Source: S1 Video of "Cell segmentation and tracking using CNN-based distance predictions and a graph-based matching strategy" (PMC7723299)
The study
The authors develop software that finds individual cells in microscopy images with a neural network predicting cell distances and neighbor distances, then links them over time with a graph-based matching step. They test it on public Cell Tracking Challenge recordings of several cell types.

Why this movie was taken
It shows the software's output on the challenge data set Fluo-N3DH-CE, a 3D fluorescence time series of a developing C. elegans embryo with a low signal-to-noise ratio. No experimental treatment is described. There is a single panel: grey is the raw fluorescence, and the coloured patches are the software's masks for the objects it tracked, not fluorescent markers. The exact colour rule is not stated; colours appear to tell objects apart. The view is probably a maximum intensity projection, as in the paper's matching still figure, so objects at different depths can overlap. The fluorescent label, strain, frame interval and scale are not given in the paper, and no clock or scale bar is visible in the first and last frames.

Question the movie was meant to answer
How does the software segment and follow individual cells over time in this embryo?

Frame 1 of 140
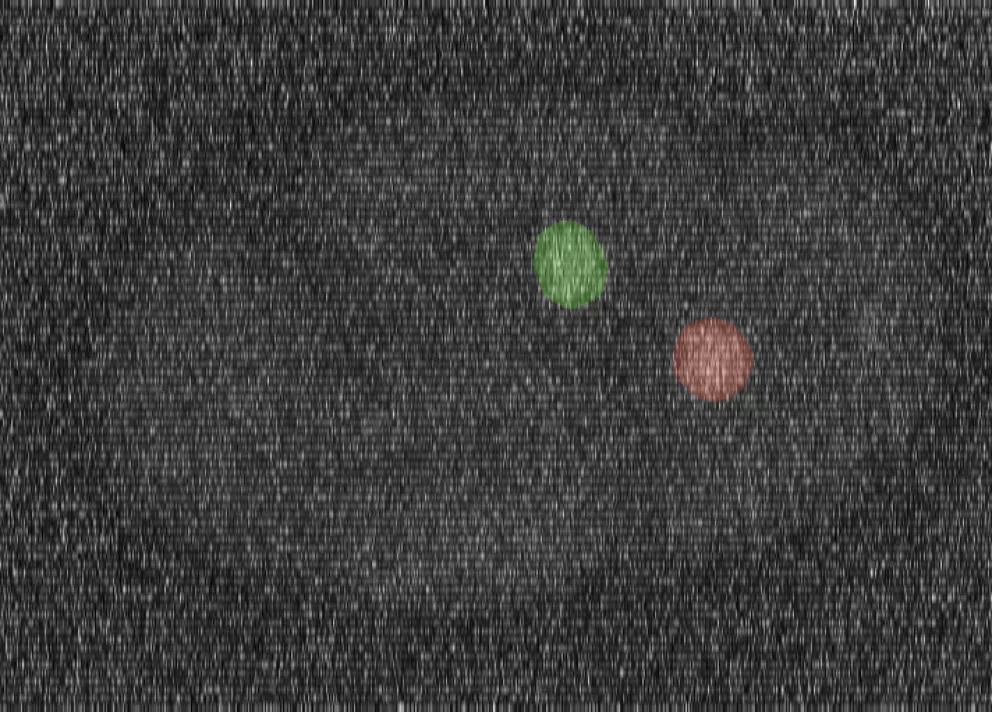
The system is an early C. elegans embryo, the product of a single egg cell dividing inside a rigid eggshell. Because the shell fixes the volume, these early divisions are cleavages: cells multiply without growing, so they and their nuclei get smaller each round. In other work the lineage is nearly invariant, with the zygote dividing unequally into a larger anterior AB and a smaller posterior P1, whose descendants then divide at characteristic times. Maternal supplies drive most of these first cycles.

The label is not stated, but it is probably a nuclear, chromatin-bound reporter, like the histone-GFP strains used for automated lineaging [PMC1501046]. Each mask would then stand for a nucleus, not a whole cell. The movie tests whether software can find these nuclei in dim signal and link mothers to daughters.

The embryo is at a very early stage, since only two nuclei are tracked within a faint haze, probably cytoplasmic signal or autofluorescence. Both are compact and rounded rather than plate-shaped, although the masks may smooth their outlines. Both lie toward one half, and the haze is indented rather than a smooth oval, with a lobe at the far end that holds no tracked nucleus. So there is probably at least one further cell, and the tracked pair are more likely the two AB daughters than AB and P1. The chromatin of P1 would then be undetected, perhaps because it is in mitosis.

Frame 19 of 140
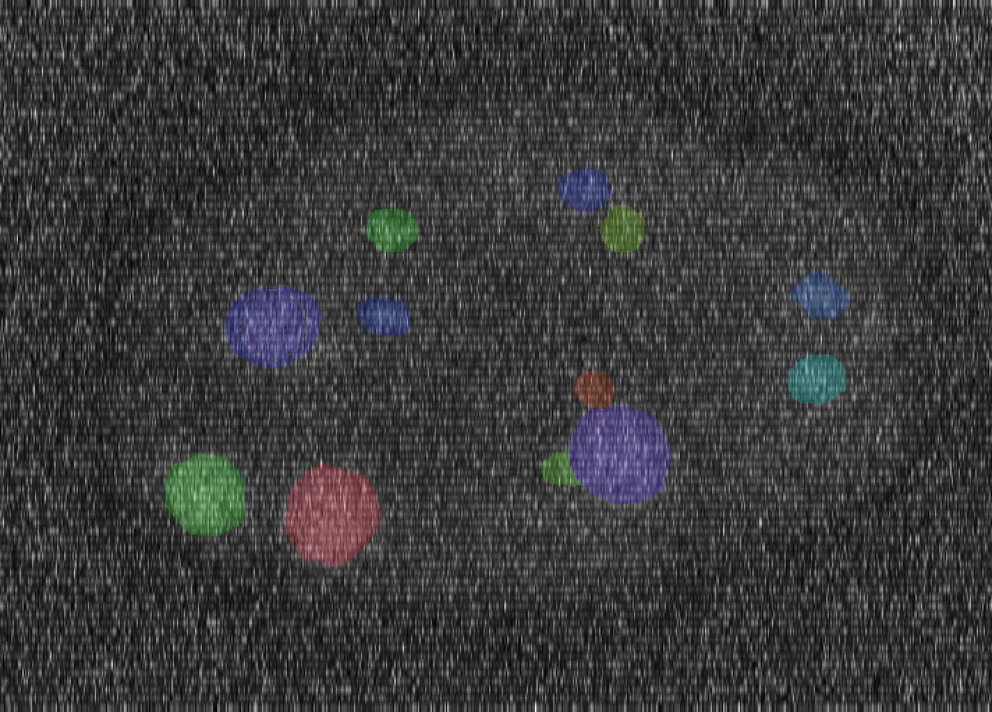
The embryo has cleaved from about the 4-cell to the 12-cell stage, in waves ordered by lineage. After the first two nuclei, two more appear, making a diamond. The original pair then divides within about a frame of each other; the lower nucleus narrows and divides next, and the far nucleus last, giving eight. The four descendants of the first pair then divide nearly in synchrony, leaving four small sister pairs beside four larger, undivided nuclei.

This order fits the known lineage: ABa and ABp first, then EMS, then P2, then the four AB granddaughters. Anterior would then lie on the side of the original pair, and posterior at the opposite end, where the last of the four, P2, divides. In other work, AB divides ahead of P1 partly because it inherits more PLK-1, which promotes mitotic entry, while P1 is also held back by a DNA replication checkpoint [PMC7859328].

Daughter nuclei start small and swell between divisions, probably as chromatin decondenses and proteins are imported. The first AB round takes place at about frames 8–10 and the second at about 17–19, so an AB cycle lasts only about nine frames here.

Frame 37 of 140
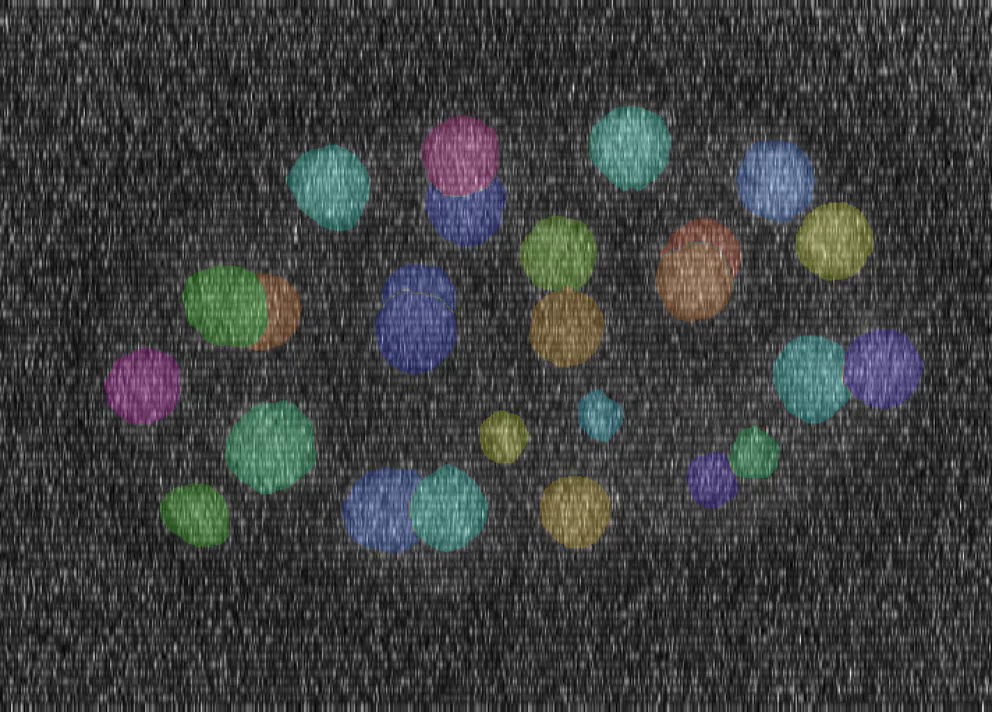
The embryo advances from about 12 to 26 cells, with each lineage still keeping its own clock. Three of the four slower nuclei divide first, in turn: the central one, probably MS, then its posterior neighbour, probably E, then probably C. The software loses some of them in mitosis: the thin metaphase plate of the presumed E cell carries no mask, and the presumed C cell vanishes for about three frames before its daughters are picked up. The eight AB nuclei, having swollen after their own division, then divide within about two frames to make sixteen. At about the same time the most posterior nucleus, probably P3, yields two daughters, likely D and the germline founder P4. Now both MS daughters have divided, leaving four small nuclei. The count of 26 matches the known stage and supports the earlier lineage assignments.

The two presumed E nuclei remain large and undivided. In other work, these gut precursors, Ea and Ep, lengthen their cycle through high WEE-1.1 expression, and are the first cells to move inside, at about this 26-cell stage [PMC4152275]. A projection cannot show whether they are ingressing here.

Even the swollen nuclei are smaller than the early ones, as expected when cleavage partitions a fixed volume.

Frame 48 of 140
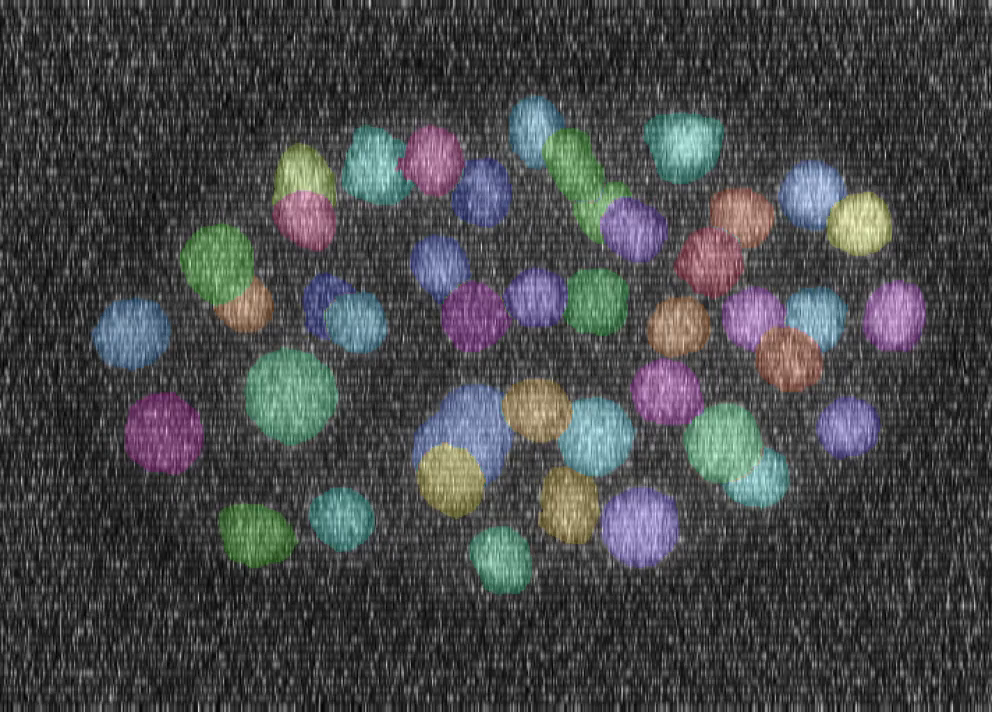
The embryo advances from 26 to roughly 44 cells. First, two nuclei in the posterior dorsal half divide almost together, giving four small daughters; they are probably the C cells. The sixteen AB nuclei then divide within about four frames, starting at the anterior end. They condense into bright, narrow plates or bars and separate into small, bright sisters that soon swell and dim. This supports a chromatin-bound reporter. The wave is essentially finished. One dorsal nucleus drops by about a third in projected area, to the size of a new AB daughter, without showing a sister, so it probably divided along the viewing axis with one daughter hidden behind the other. One elongated mask probably joins two sisters.

The presumed MS, E, D and P4 nuclei sit out this round, so MS and E in particular are now clearly larger than most AB nuclei. Both E nuclei have shifted from the ventral side toward the middle, while smaller nuclei lie along that edge. This fits gut-precursor ingression, driven in other work by apical actomyosin constriction, with neighbours closing over. Embryo rotation or depth overlap could contribute to the shift.

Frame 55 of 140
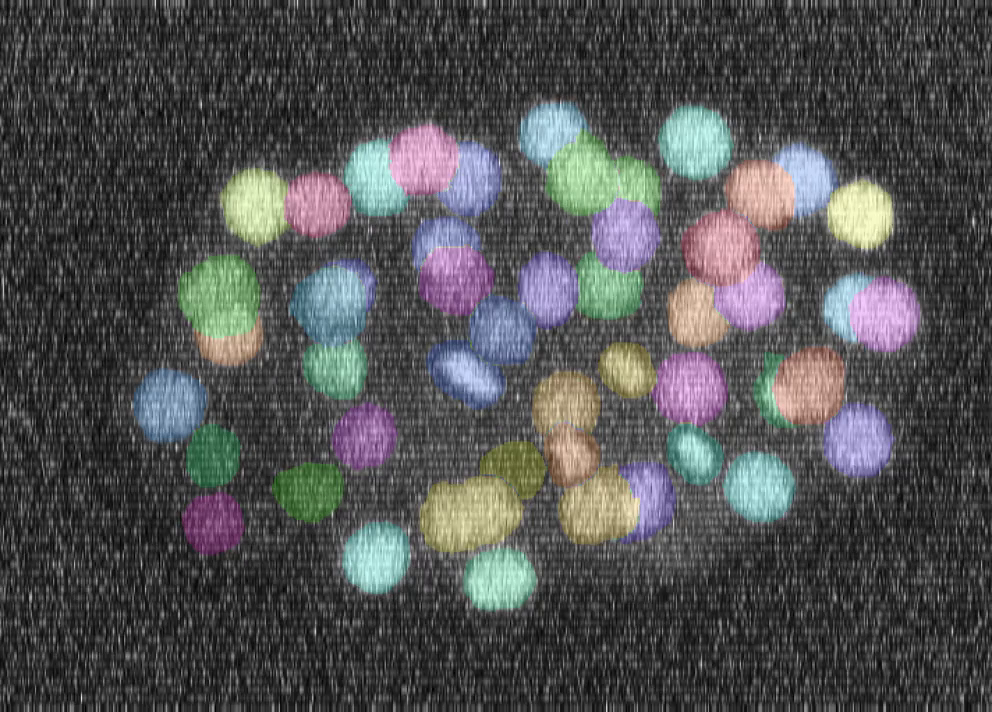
The embryo moves from roughly 44 to about 49 nuclei as the lineages that sat out the AB round take their turn. A far-posterior nucleus, probably D, narrows, then gives two small daughters. Over the same few frames the large internal posterior nucleus, probably one E cell, also divides. Two masks on either side of the central cluster suggest the other E divided too, although overlap hides it. The MS nuclei follow: one forms a bright plate and two begin dividing into small, bright daughters, while a third is at plate stage now and a fourth is still undivided.

The count fits 32 AB, 6 MS, 4 E, 4 C, 2 D and 1 P4, on course for the known 51-cell stage. The presumed E cells took about 29 frames between divisions and their MS cousins about 14 before their previous one. This twofold difference matches the 40–42 and 22–24 minutes known for Ea/Ep and MSa/MSp [PMC4152275].

While they sit in interphase at nearly constant size, the AB nuclei brighten by about a quarter or more, although the background outside the embryo does not change. They are probably accumulating newly made reporter. The presumed P4 nucleus does not brighten, as expected if PIE-1 keeps germline transcription off [PMC11631511]; its depth or unequal maternal loading could contribute.

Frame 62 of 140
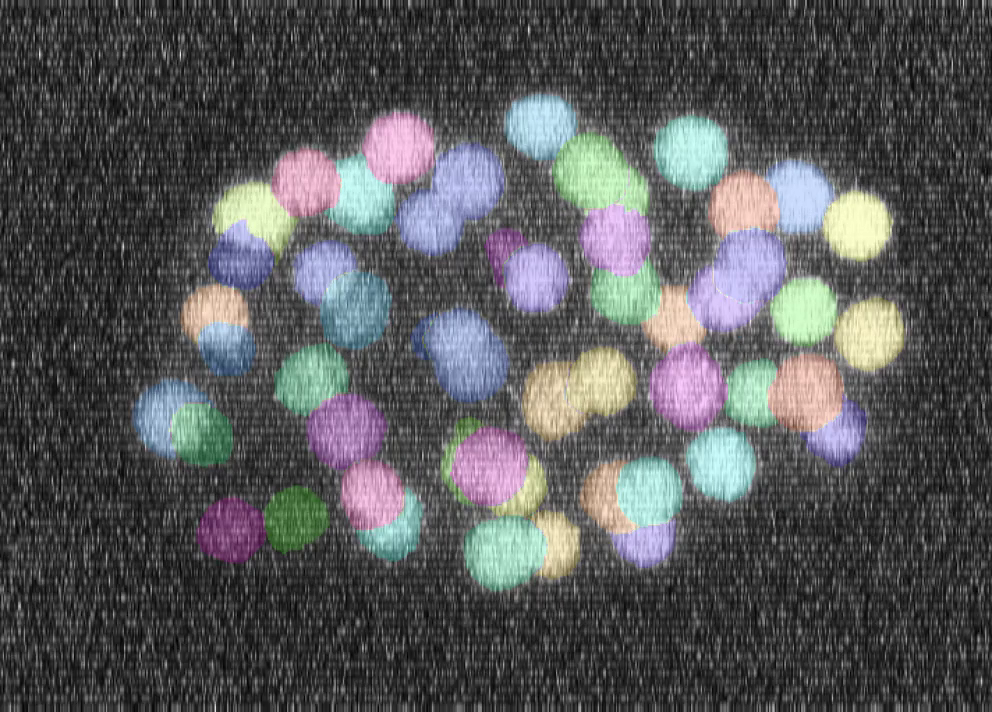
The embryo finishes the MS round, then enters a lull with almost every nucleus in interphase. The central metaphase plate separates into two compact, bright daughters, one shifting toward the ventral posterior side. The last undivided MS nucleus then shrinks and brightens as its chromatin condenses, and it also appears to divide, adding a nucleus to the ventral anterior cluster. That completes eight MS nuclei and brings the total to about 51, supporting the earlier lineage count.

For the rest of the interval I see no convincing mitosis: MS daughters swell and dim, and AB nuclei stay round. In other work, lulls like this arise because cells within a lineage divide nearly together, and interphase lengthens as cleavage proceeds.

Neighbours keep shifting, especially ventrally, consistent with gastrulation rearrangements, though a projection cannot show ingression. A new posterior mask more likely resolves overlapping nuclei than marks a birth, since no plate preceded it; other masks also merge and split without chromatin change.

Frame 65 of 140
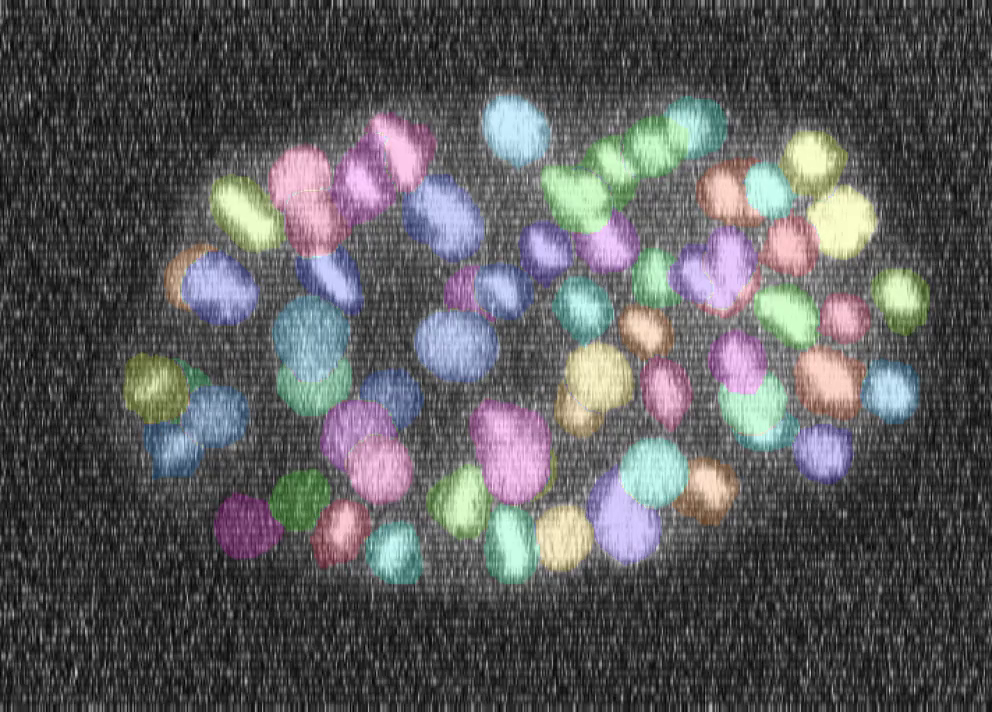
The lull ends abruptly as the AB lineage starts its next round, which in other work takes AB from 32 to 64 cells. One nucleus near the presumed anterior end narrows into a bright bar and divides first, and a neighbour splits at about the same time. Plates then appear through much of the anterior half, and by now many have become pairs of small, bright daughters. Farther back, several nuclei are still narrow plates, while a few at the posterior end look newly divided. The wave is therefore broadly anterior-first but not a strict sweep. Tracked nuclei rise from about 50 to about 60, with the round unfinished.

This near-synchrony probably reflects similar cell-cycle timing inherited through shared ancestry, rather than a signal passing along the embryo.

Several large, round central and posterior nuclei stay in interphase, including the presumed E cells, consistent with slower non-AB clocks. Overlap and newly merged masks, especially in the ventral middle, make individual identities and the exact count uncertain.

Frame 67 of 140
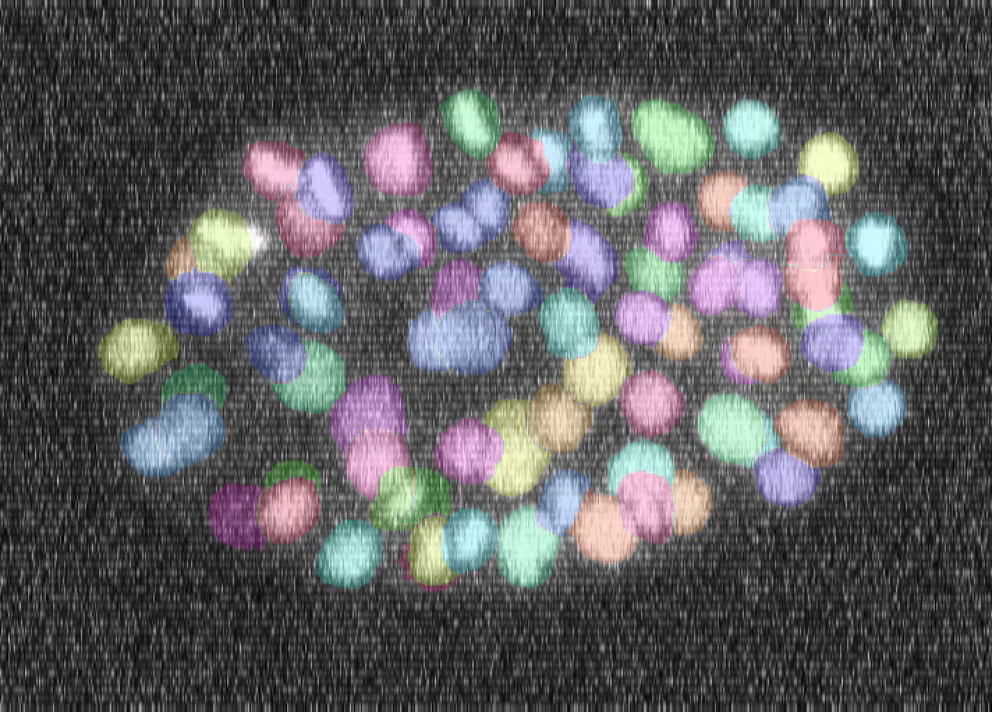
The AB round sweeps to near completion within two frames: tracked nuclei rise from about 60 to roughly 80, close to the 83 expected if 32 AB cells become 64 while the others wait. Some of the rise, notably in the ventral middle, probably comes from merged masks separating.

The anterior nuclei have mostly left mitosis. Their bright, compact daughters become rounder and more even, as expected when chromatin decondenses and nuclear envelopes re-form. The posterior dorsal nuclei lag: plates and bars there give way to small neighbouring nuclei, but a few bright, narrow nuclei remain, so the round may not be quite finished. One compact bright spot beside a posterior dorsal nucleus has no mask and is probably a newly separated daughter the software missed.

Several large central and posterior nuclei, including the presumed E cells, stay dim and broad, keeping their slower clocks. One becomes two-lobed without a clear preceding plate, so I would favour overlapping neighbours over division.

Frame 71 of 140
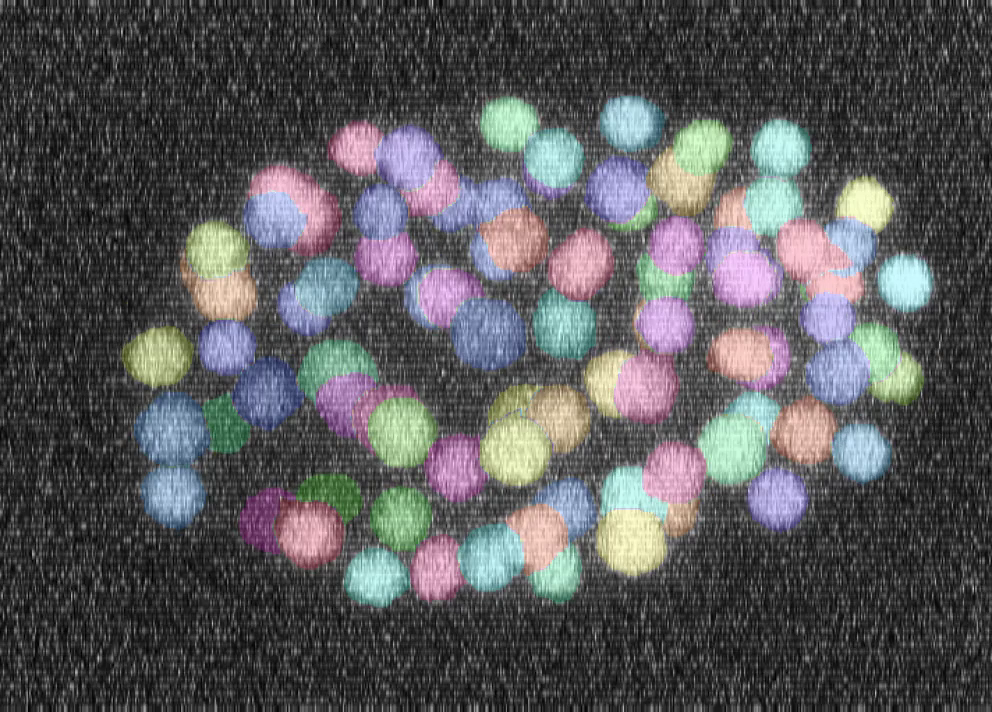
The embryo finishes the AB round and enters another lull. The last narrow, bright nuclei, mostly in the posterior dorsal region, disappear within about two frames. One posterior dorsal nucleus still looks like a bright bar after its neighbours have rounded, then small, even nuclei occupy that region. Some of these laggards may be C cells, which in other work divide soon after AB. By now nearly every nucleus is round and evenly textured, with no convincing metaphase plate. This suggests that chromatin has decondensed and nuclear envelopes have re-formed, though the masks also favour smooth outlines.

The tracked count stays in the seventies to about 80, as expected for 64 AB nuclei plus MS, E, C, D and P4 nuclei with some hidden by overlap. The whole image darkens in a single step early in this interval, including the empty background outside the shell, so the fainter haze between nuclei is a display change and says nothing about the reporter.

Neighbours then slide and rotate past one another while interphase nuclei keep their size, which fits cells settling after division and continuing gastrulation rearrangements. The central two-lobed object resolves into separate, overlapping nuclei without condensing, supporting overlap over division. A posterior dorsal mask that splits late probably separates neighbours, too.

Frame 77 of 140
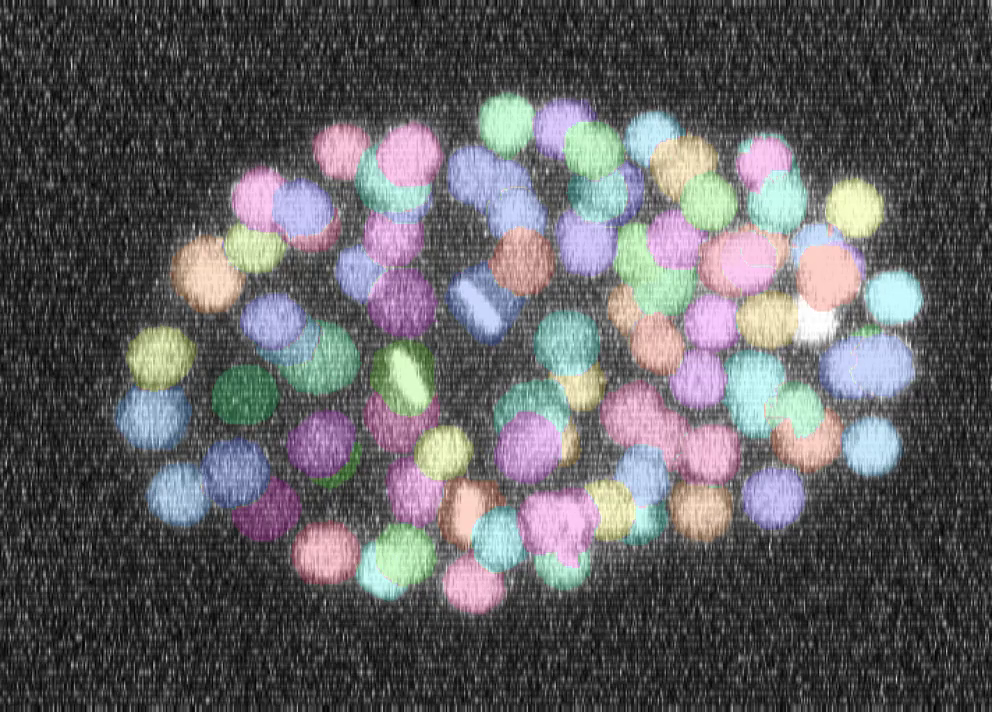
The embryo leaves its lull as the presumed MS lineage divides while most AB nuclei stay round in interphase. In the ventral middle and just anterior to it, nuclei narrow into bright plates, beginning with one or two, then several more. Within a frame or two, small compact daughters replace them, then begin to round up. Their position and near-synchrony, about 20 frames after the last MS round, fit MS going from eight to sixteen cells, although ventral overlap and merging masks prevent a reliable count. A narrow ventral nucleus suggests the round is not quite over.

Two large nuclei just posterior of the centre are the last to condense, and both now look like metaphase plates. They are probably late MS cells too: the more ventral one can be followed back to a daughter of the central MS plate born about 21 frames earlier, and the other is probably its sister.

The presumed E nuclei sit this round out. One that can be followed since its birth, about 24 frames ago, stays large, round and evenly textured beside the dividing cells. Its cycle is already longer than that of its MS cousins, so different lineage clocks still set the order.

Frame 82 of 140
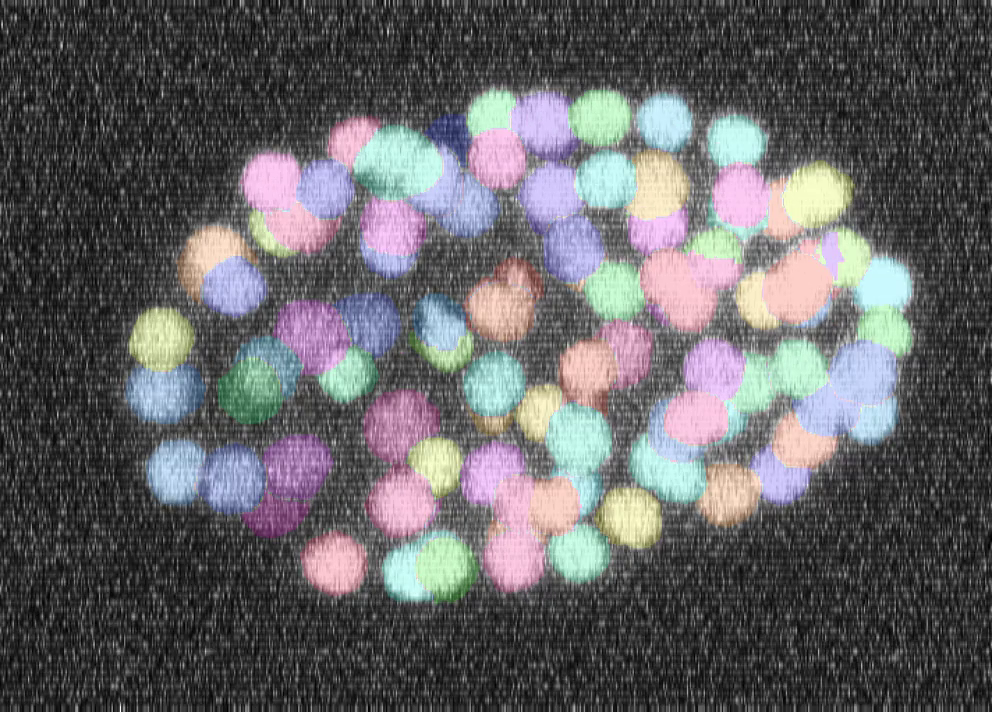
The last two presumed MS cells complete mitosis early in this interval, and the embryo then returns to a mostly interphase lull. The plate nearer the ventral side is replaced in a single frame by compact, bright nuclei on either side of its former position, as expected when the spindle pulls sister chromatids apart perpendicular to the plate. The other plate does the same, although a large, undivided neighbour overlaps one of its daughters. The daughters then dim, round up and swell, presumably as chromatin decondenses and nuclear import resumes.

The last narrow ventral nucleus, probably also MS, appears to split, supporting completion of that round. Most AB nuclei remain round, and the anterior double-lobed masks merge and separate without plates, so I read them as overlap.

The large internal posterior nuclei show no division, including the presumed E nucleus followed since its birth nearly 30 frames ago. The gut lineage therefore still seems to have four cells, lagging well behind MS. Masks swap between neighbours in this crowded interior, so nuclear size and position are safer guides than mask continuity. A small bright nucleus exposed dorsal of centre may be condensing, or may only be overlap.

